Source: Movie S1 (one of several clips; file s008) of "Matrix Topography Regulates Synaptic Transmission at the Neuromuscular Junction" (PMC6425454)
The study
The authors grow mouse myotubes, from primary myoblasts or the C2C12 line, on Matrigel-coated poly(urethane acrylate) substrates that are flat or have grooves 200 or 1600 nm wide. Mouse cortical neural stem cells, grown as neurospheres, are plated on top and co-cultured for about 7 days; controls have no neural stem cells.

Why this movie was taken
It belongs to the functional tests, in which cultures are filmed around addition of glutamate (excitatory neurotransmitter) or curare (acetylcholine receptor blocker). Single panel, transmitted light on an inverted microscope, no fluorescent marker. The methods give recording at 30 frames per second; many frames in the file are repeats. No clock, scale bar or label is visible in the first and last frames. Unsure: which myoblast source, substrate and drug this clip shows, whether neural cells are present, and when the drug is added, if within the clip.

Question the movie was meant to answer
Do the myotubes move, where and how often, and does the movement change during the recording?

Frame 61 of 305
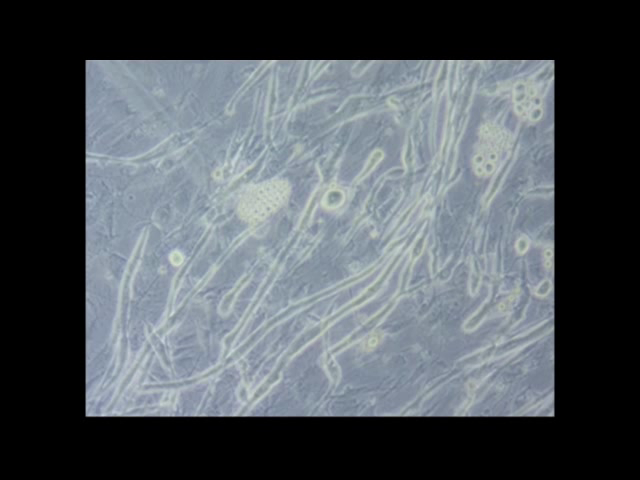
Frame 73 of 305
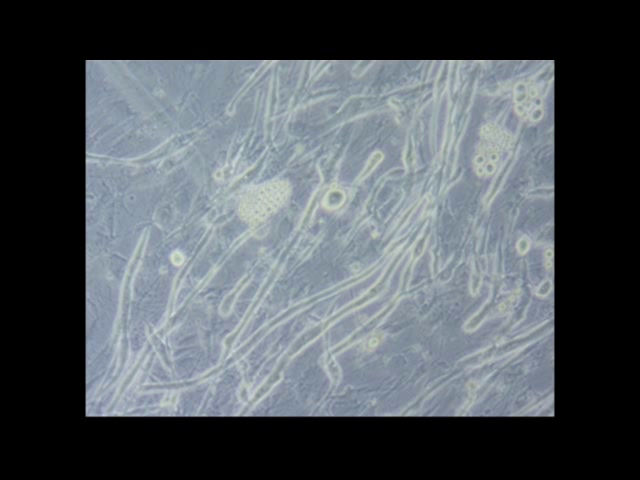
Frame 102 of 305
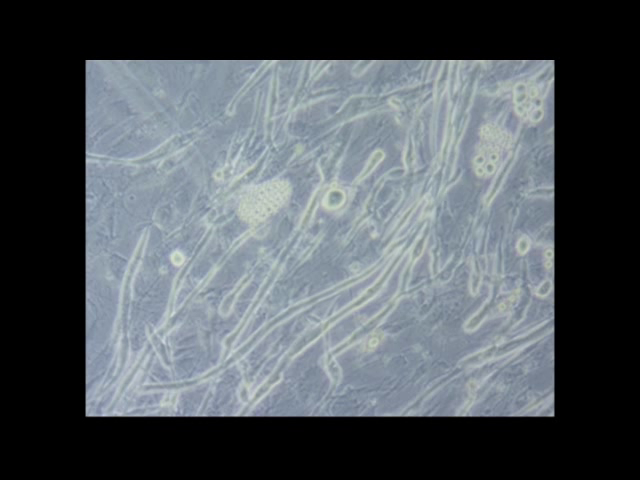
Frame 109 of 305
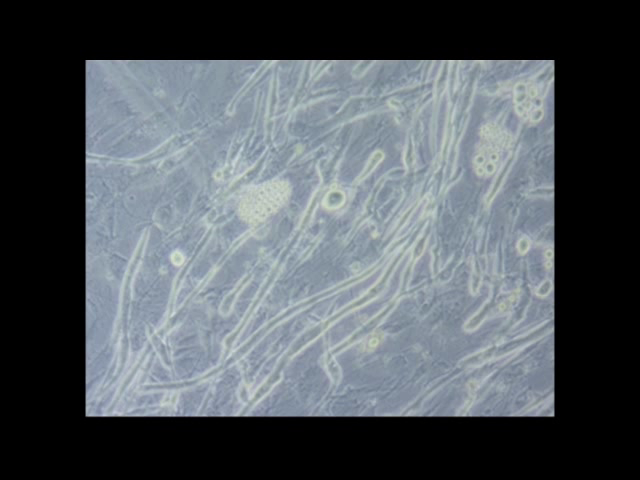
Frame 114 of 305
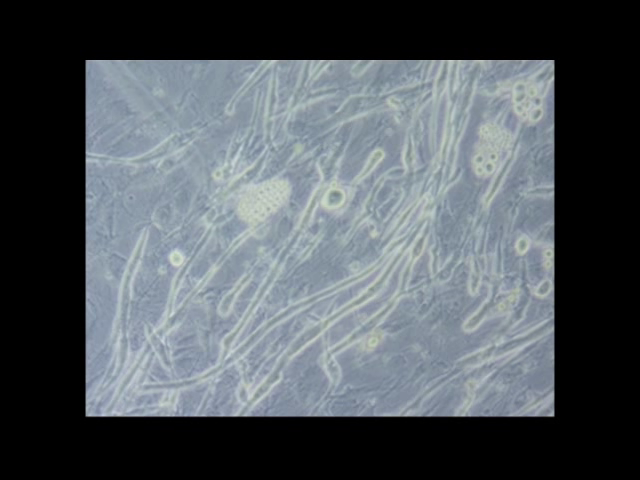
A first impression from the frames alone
The fan goes through a burst, a pause and an irregular restart. The fan beats sparsely at 43 and 61, runs a train from 90 to 191 mostly every 12 frames, pauses until 245 apart from one weak pull at 221, then beats at 245, 263, 275 and 299. The tube beside the round cell keeps beating throughout, so the cause is local. Aneural mouse myotubes carry calcium and calcium-activated potassium currents (PMC6190753). A guess is that calcium built up during the train opens potassium channels and silences the bundle until calcium falls. Fatigue, channel inactivation or a bursting neuron would fit too. One burst and one pause cannot show that the pattern repeats.

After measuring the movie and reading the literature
Muscle fibre bundle beats faster, then irregularly
In one clip, one bundle of cultured muscle fibres twitched irregularly, ran one regular spell of about 2.5 twitches a second, slowed with a single weak twitch in 1.8 seconds, and then twitched irregularly again; the cause was not tested.

No measurement here can test why the fan changed rhythm: there is one train and one slow stretch, in one bundle of one clip, without calcium, voltage or blockers.

The movements are real. The file contains 51 distinct images, about five per second; other frames are repeats. With drift removed, the fan moves mostly 1 to 1.9 pixels per beat, against 0.05 in still regions. Beats occur at 43 and 61, then 90, 102, 119, 131, 143, 155, 167, 179 and 191, weakly at 221, and at 245, 263, 275 and 299, as the first reader wrote. One neighbouring tube keeps 1.7 to 1.8 beats per second, so the change is local relative to that tube.

Whether a distinct pause exists depends on the weak beat. If it counts, the two gaps (30 and 24 frames) resemble earlier gaps of 29 and 24 frames, and shuffled intervals give as sparse a stretch 90% of the time. If it does not, the 54-frame gap is the longest in the clip and directly follows the train, which favours the first reader; a marginal movement at 78 also weakens my comparison. The train is modestly unusual by one shuffle (p=0.036, uncorrected) and not by two others (longest run p=0.10, binomial p=0.34). Its two-image period is the sampling limit. Simulated missed beats often produce such gaps if twitches are visible for 160 ms or less, and sometimes for longer visibility when the rhythm is slow and irregular.

The clip is probably Figure 8D-flat, C2C12 myotubes given glutamate at about 2 s, inferred from file order, duration and unaligned tubes. The field shifts 0.8 pixel at frame 73 and back at 114; three other clips jump near the times Table 1 lists for their inferred panels. The train starts 0.6 s after the shift. A response to glutamate or handling is possible, but the neighbouring tube does not speed up.

The paper plots pooled contraction and does not resolve this bundle. Five other movies show no clear repeat, but three defeat the measurement, one shows weak irregular clusters and one no movement. Spontaneous, variable myotube activity is known (PMC6190753), as are rhythmic contractions in neuron-muscle strips (PMC7064368). What remains new is one bundle's beat record. I favour irregular firing with one faster spell, at about 60%; the potassium-channel idea is neither supported nor excluded.

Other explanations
1. Calcium-activated potassium silencing after the train (first reader): about 8%. For: if 221 is not counted, the longest gap (9 images) directly follows the train. Against: a weak beat at 221, earlier gaps of 4-5 images, one event only. Untested.

2. A bursting neuron driving the fan: about 12%. Neural cells are probably present if this is 8D, but no axon or neural activity can be seen. Untested.

3. Missed beats from coarse sampling: about 12%. In simulation two adjacent gaps of at least 4 images occur in 29-89% of runs if a twitch is visible for 120-160 ms. At 200-240 ms they occur in 0-5.5% for mean period 400 ms, 0-24% for 480 ms and 0-54% for 560 ms, depending on irregularity. Movement in two consecutive images (43/49, 114/119, 245/251) favours about 200 ms or longer, but is not a measurement of duration. Not excluded.

4. Fatigue or channel inactivation: about 8%. Train amplitudes 1.8, 1.8, 1.4, 1.6, 1.7, 1.3, 1.9, 1.4, 1.2 px show only a late drop, which phase sampling could also give. Untested.

5. Codec artefact: rejected. The refresh shares the 12-frame period, but beats occur at content changes before the refresh and still regions show none.

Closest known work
PMC6425454 (source, opened): probably this clip, pooled contraction after glutamate. New here: only the beat times of one bundle.

PMC6190753 (opened by keyword): the nearest known. Aneural mouse primary myotubes contract and spike spontaneously, with several firing and propagation patterns. Same: spontaneous, variable, spatially distinct activity. Differs: electrodes, aneural, no train-then-pause in the passages I saw. The potassium-channel statement attributed to it was not among the passages returned, so it is unverified.

PMC7064368 (opened by keyword): neuron-muscle strips with rhythmic spontaneous and evoked contraction, and neural bursting. Differs: 3D strips, optical stimulation, force traces.

PMC7190368 and PMC7599749: not opened, search openings only.

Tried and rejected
Raw intensity difference: distorted by drift and the 73-114 shift; replaced by drift-corrected flow. Running-median baseline: distorted by alternating images; replaced by a low percentile. Codec refresh as cause of the rhythm: rejected. Same pipeline on s007, s010, s011: fails or is swamped by shifts (apparent displacements 3 to 76 px), so no absence is claimed. A simple binomial test for excess beats in the train window gave p=0.34, against a rate rise. One script returned nothing and one errored. Not run: interval shuffling with the weak beat 221 excluded.

